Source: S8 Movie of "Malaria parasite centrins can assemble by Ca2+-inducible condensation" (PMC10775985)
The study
Centrins are small calcium-binding proteins found at eukaryotic centrosomes. The authors purify recombinant centrins from the malaria parasite Plasmodium falciparum and other species, add calcium in vitro, and study how the proteins assemble; they also study centrins in living parasites.

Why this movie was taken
It extends the in vitro test to a centrin from a distant eukaryote, Trypanosoma brucei centrin A (TbCenA) with a 6His tag. There are no cells: it is a 100 µM protein solution in 50 mM BisTris, pH 7.1, at 37°C, with calcium chloride added to 2 mM. It is a single-panel grey transmitted-light image with no fluorescent marker; contrast comes from the optics. The paper calls the rounded objects protein droplets. One frame per second, 27 frames; the field is 10 x 10 µm. No clock or scale bar is printed, and the time between calcium addition and the first frame is not given.

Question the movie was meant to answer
How do the objects in a TbCenA solution behave over time after calcium is added?

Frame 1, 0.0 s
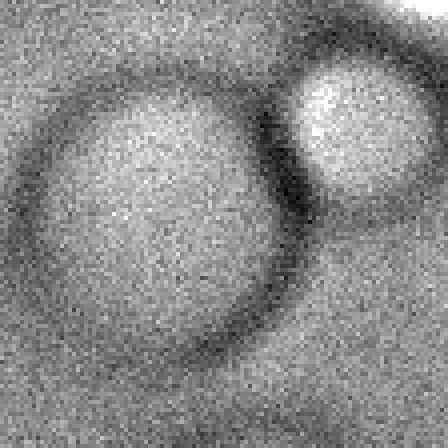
Centrin A is a small EF-hand protein, and in this cell-free solution it has probably already separated into protein-rich droplets within a dilute phase. In other centrins, calcium binding to the EF-hands changes the protein's shape and can expose surfaces that bind partners or other centrins; many weak contacts of this kind could drive condensation. Here calcium outnumbers protein about twenty to one, so calcium supply should not limit binding. In cells, centrins work at centrosomes and basal bodies, where regulated self-assembly could help concentrate them.

The movie tests what material the assemblies are made of. Liquid droplets should round up, and on contact should fuse and relax into one sphere under surface tension; gels or solid aggregates would stick and keep their shapes.

Assembly is already well advanced: a droplet roughly 6 µm across lies against a neighbour of about 3.5 µm, and part of another object may lie at the field's corner. Their smooth, rounded outlines suggest surface tension, though one frame cannot prove fluidity. A dark boundary still separates the pair, so their contents have not visibly merged. Because blurred refractive edges can overlap in projection, true contact is uncertain. Without a calcium-free frame, this view alone cannot show that calcium caused the assembly.

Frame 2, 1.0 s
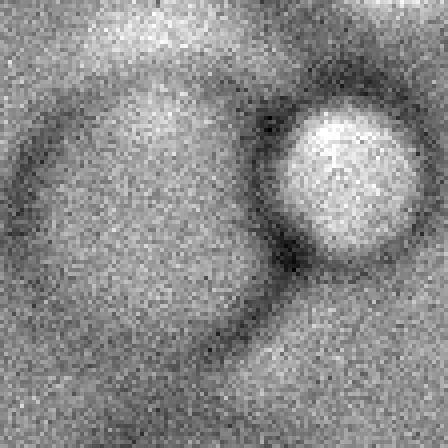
The smaller centrin A droplet is mobile and has slid about 1.2 µm along the flank of the larger one in a second, without merging. Brownian motion could account for this: a sphere this size in a water-like medium would typically wander just under 1 µm per second at 37°C. Slow flow in the chamber could also contribute, though the larger droplet's far edge hardly moves. The smaller droplet is therefore not rigidly glued in place, as a stuck aggregate would be.

The smaller droplet stays round, while the larger one's facing edge now looks flattened or slightly indented around it. A soft droplet could yield like this, but a droplet at a different height, overlapping in projection, would look much the same. The dark boundary persists, so fusion has not visibly begun. If they truly touch, a thin film of dilute solution may still separate them. The smaller droplet's brighter interior probably reflects a height or focus change, not added protein.

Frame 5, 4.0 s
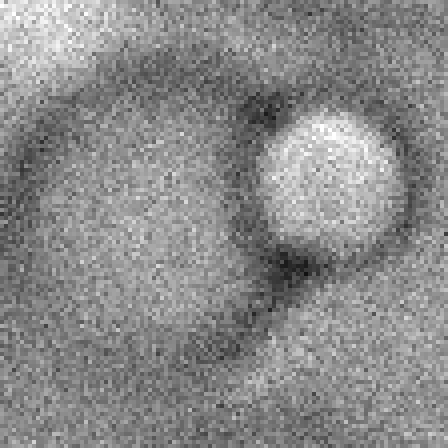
The smaller centrin A droplet now looks held by its neighbour, though the two have not visibly merged. It creeps about 0.4 µm toward the larger droplet in three seconds, in even steps of roughly 0.15 µm per second along one line. Free diffusion would typically carry it about 1.5 µm in random directions, so a steady pull is more likely: adhesion, or surface tension acting on a first small contact that cannot be resolved here.

The larger droplet's facing edge recedes by a similar amount and its far side moves outward by about 0.2 µm. That fits a soft body yielding or being nudged aside, or the smaller droplet sliding over or under it. The dark band between them keeps paling and dark wedges remain at both ends, while the smaller droplet's outer rim keeps nearly all its contrast. A focus change should weaken both, so the boundary itself is probably changing, perhaps as the film of dilute solution thins, a step that often delays coalescence. No neck clearly joins their interiors and both stay rounded, so fluidity remains unproven.

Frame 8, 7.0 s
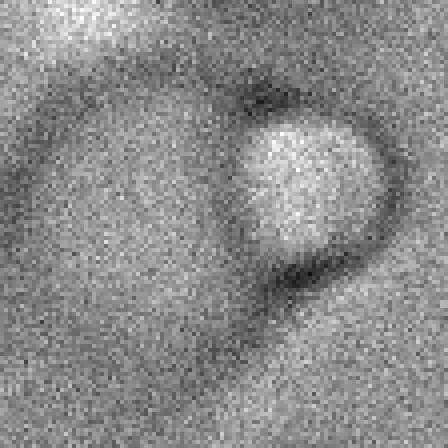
The two centrin A droplets are probably starting to coalesce. The sharp notch below their contact fills in, and its dark wedge stretches into a band that carries the smaller droplet's rim almost straight onto the larger one's flank. The pair is gaining a shared outline, as expected when surface tension pulls material into a widening neck. Two spheres overlapping at different heights should keep their notches, so simple overlap now looks less likely.

The smaller droplet moves steadily, about 0.5 µm toward its neighbour, and its bright interior loses its circular shape, becoming angular on the contact side. The boundary between them pales further but still shows, so complete mixing is not visible; lensing by a half-merged shape could also leave this trace.

Droplets this size with water-like viscosity would typically fuse in well under a second. If this is fusion, a change taking seconds suggests a viscous protein phase, low surface tension, or both.

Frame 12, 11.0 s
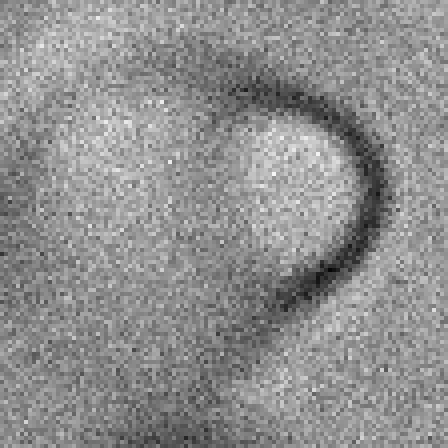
The two centrin A droplets are now almost certainly fusing, because the boundary between them fades until only a faint shading remains and one smooth rim runs around the former small droplet onto its neighbour's flanks. Both notches have largely filled, and the small droplet has become a broad, blunt cap. Its tip draws back about 0.4 µm in four seconds, as surface tension would demand. The body's far side has slipped out of view, so its full length cannot be followed. Overlap at different heights now looks unlikely.

The body is still elongated after several seconds, so viscosity appears to slow its rounding: its protein contacts probably break and re-form, letting it flow. The larger part has also widened, from about 6.2 µm at 4 s to 6.6 µm. Taking in the smaller droplet's protein could account for that much. But its rim pales while the cap's rim darkens, which a focus change alone would not readily explain, so the larger part may also be flattening, perhaps onto the chamber glass.

Another round droplet with a dark rim and bright centre skirts the edge of the field, clearest at 9 s, and apparently shifts sideways by micrometres within seconds without joining, suggesting drift or flow in the solution.

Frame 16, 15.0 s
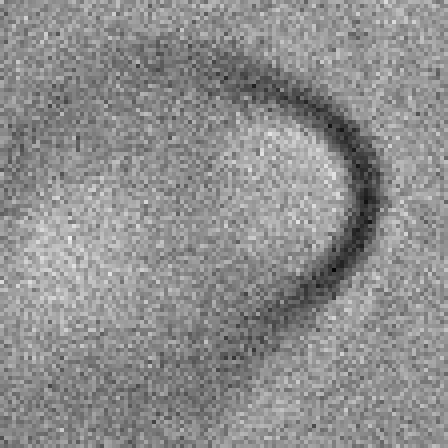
The two centrin A droplets now behave as one fluid body, and surface tension is still smoothing it, though more slowly. The former small droplet widens into a blunt nose whose rim runs in an unbroken curve onto both flanks. The last shading between the two interiors is almost gone, and the nose's bright interior spreads and dims as its curvature relaxes. Its tip retreats about 0.2 µm in four seconds, half the earlier rate. Slowing is expected of a viscous liquid, because smaller curvature differences leave less pressure to drive flow.

The body is probably not heading for a free sphere. It is now about 6.8 µm across and more than 8 µm long, whereas two spheres of the starting sizes would combine into one about 6.5 µm across. Unless protein joined from outside the view, the body must be flattened, most simply by wetting the chamber glass. The larger part's pale rim beside the nose's sharp one fits a thinner, shallower edge there.

A diffuse bright patch drifts about 4 µm across the larger part between 11 and 14 s, then weakens. The body's outline does not respond, so it is probably an out-of-focus droplet passing at another height, not flow inside the merged phase.

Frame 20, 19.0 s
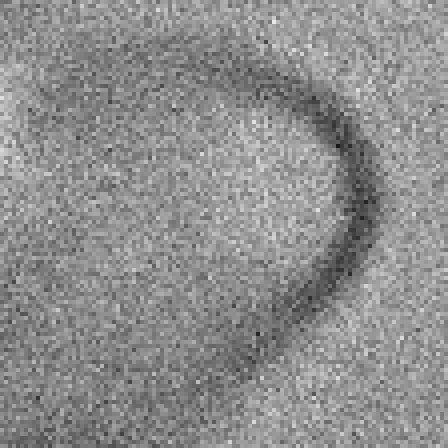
The merged centrin A body keeps changing shape, now mainly by spreading rather than pulling into a sphere. Its nose tip retreats only 0.1–0.2 µm in four seconds, close to the limit of what can be measured here, while the lower flank moves outward by a similar distance and the width grows to about 7 µm. The rim stays continuous and no trace of the old boundary returns, so the two protein phases have joined stably.

The nose's rim now becomes broader and paler and its bright interior dims, as the larger part did earlier. A shallower, thinner nose would bend light less, so the former small droplet is probably flattening onto the glass in its turn. A companion recording of an algal centrin, which the authors describe as surface wetting, shows a droplet's rim widen and pale in the same way. A small focus drift could contribute, and none of this need mean that protein is dissolving. Contact with the glass would add drag, so the slow relaxation of the tip is not a clean measure of the protein phase's viscosity.

A bright patch over the larger part appears at 18 s and has largely gone a second later, too fast for a body this slow to reshape; an out-of-focus droplet passing at another height is more likely.

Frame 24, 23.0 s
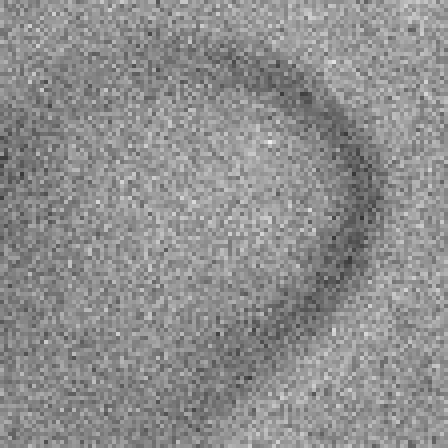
Another centrin A droplet visits the merged body and leaves without visibly joining it. Its dark rim appears beside the lower flank at 20 s, slides about 2 µm along it in the next second, lingers at 22 s, and is gone by 23 s, leaving the merged body's rim smooth. Either it passed at another height, or any contact was too brief for the film of dilute solution to drain. The first pair lay side by side for several seconds before merging, so contact time may limit fusion. Its speed exceeds typical Brownian motion at this size, so flow may contribute.

The merged body's nose has stopped retreating, but the body still seems to spread slightly: its width reaches about 7.2 µm, and the rim keeps paling all the way around the nose. The nose's interior, once bright, is now no brighter than the surrounding solution, as expected if its lens-like dome has flattened. Focus drift could exaggerate this. The nose remains somewhat tapered; a liquid edge held where it meets the glass could keep that shape, without the protein having to stiffen.

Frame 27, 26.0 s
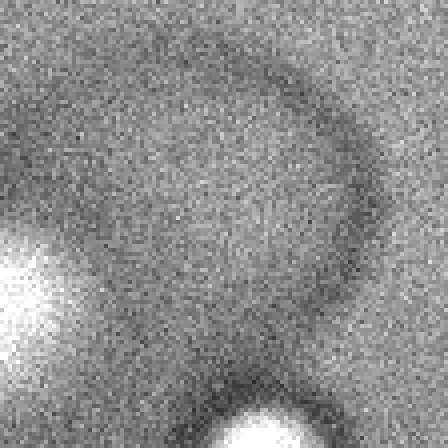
Another centrin A droplet reaches the merged body, with no sign of fusing yet. Its edge enters view beside the lower flank at 24 s and advances toward the body by roughly 0.6 µm in the last second, a pace Brownian motion could produce. It might be the visitor from 20 s returning. Its dark rim now abuts or overlaps the flank, but a notch remains and no neck joins them. The first pair also lay together for seconds before merging, so this contact may simply be too recent. The newcomer's strong rim and bright centre, like the small droplet's at the start, suggest a tall, rounded drop beside a body that has become shallow.

A bright patch appears within one second over the body's far side, probably an out-of-focus droplet at another height, since the merged phase reshapes far too slowly to do this.

The merged body keeps a smooth, undivided outline, its tip does not retreat and its rim pales a little more. Overall, the movie supports viscous liquid droplets that coalesce slowly and probably spread on the glass; without a calcium-free comparison, it cannot show that calcium caused them to form.

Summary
Trypanosome centrin A, a calcium-binding EF-hand protein, is already in micrometre-sized droplets at 0 s, probably a protein-rich phase held together by many weak contacts that break and re-form. A droplet about 6 µm across lies beside one of about 3.5 µm. The smaller droplet slides along its neighbour by 1 s, then creeps steadily into it at about 0.15 µm per second while the boundary between them pales. From about 7 s the notches fill, and by 11 s one smooth rim encloses both and the former small droplet is a blunt cap. Surface tension probably drives this merging, while viscosity slows it: the tip retreats about 0.4 µm between 7 and 11 s, 0.2 µm by 15 s, and almost nothing after 19 s. Meanwhile the body widens, from about 6.2 to 7.2 µm across, and its rim pales, first around the larger part and then around the nose. It is therefore probably flattening and wetting the chamber glass. Other droplets pass at 9 s and 20–22 s without visibly joining, and one abuts or overlaps the merged body at 26 s, unfused.

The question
The movie answers this partly. After calcium addition, centrin A droplets move, meet, fuse and probably spread over seconds, as viscous liquids would. The key evidence is the separate pair at 0–4 s, the filling notches at 7 s, the shared rim at 11 s, and the undivided, widening outline from 15 s to the end. Solid aggregates should not merge this way. However, this is one fusion event in a small field, part of the merged body lies out of view, its height was not measured, and droplet formation was not recorded. Without a calcium-free control or a reversal with chelator, the movie cannot show that calcium causes assembly.

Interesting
1. The merged body grows too large in outline to be a sphere: two spheres of these sizes would make one about 6.5 µm across, yet the body exceeds 8 µm in length and 7 µm in width. Wetting is the likeliest reason, and a companion recording of algal centrin, described by the authors as wetting, shows a similar widening and paling. Confidence is moderate; focus drift or protein joining from outside the view could contribute. Side-view imaging of labelled droplets on plain and passivated glass would test it.

2. The pair lies together for several seconds before visibly merging, and passing droplets do not fuse. A draining film of dilute solution, or surface charge, may delay coalescence. Confidence is moderate to low, since contact depth is unknown. Holding droplets together with optical tweezers at different salt concentrations would test this.

3. The tip relaxes over several seconds, suggesting very roughly 1–2 s per µm of droplet size for viscosity over surface tension. I am fairly confident it is slow, but not of the value, because drag on the glass would inflate it and the tapered nose may be held at the glass. Many fusions between suspended droplets, plus photobleaching recovery of labelled centrin, would test whether time scales with size and how fast molecules exchange.

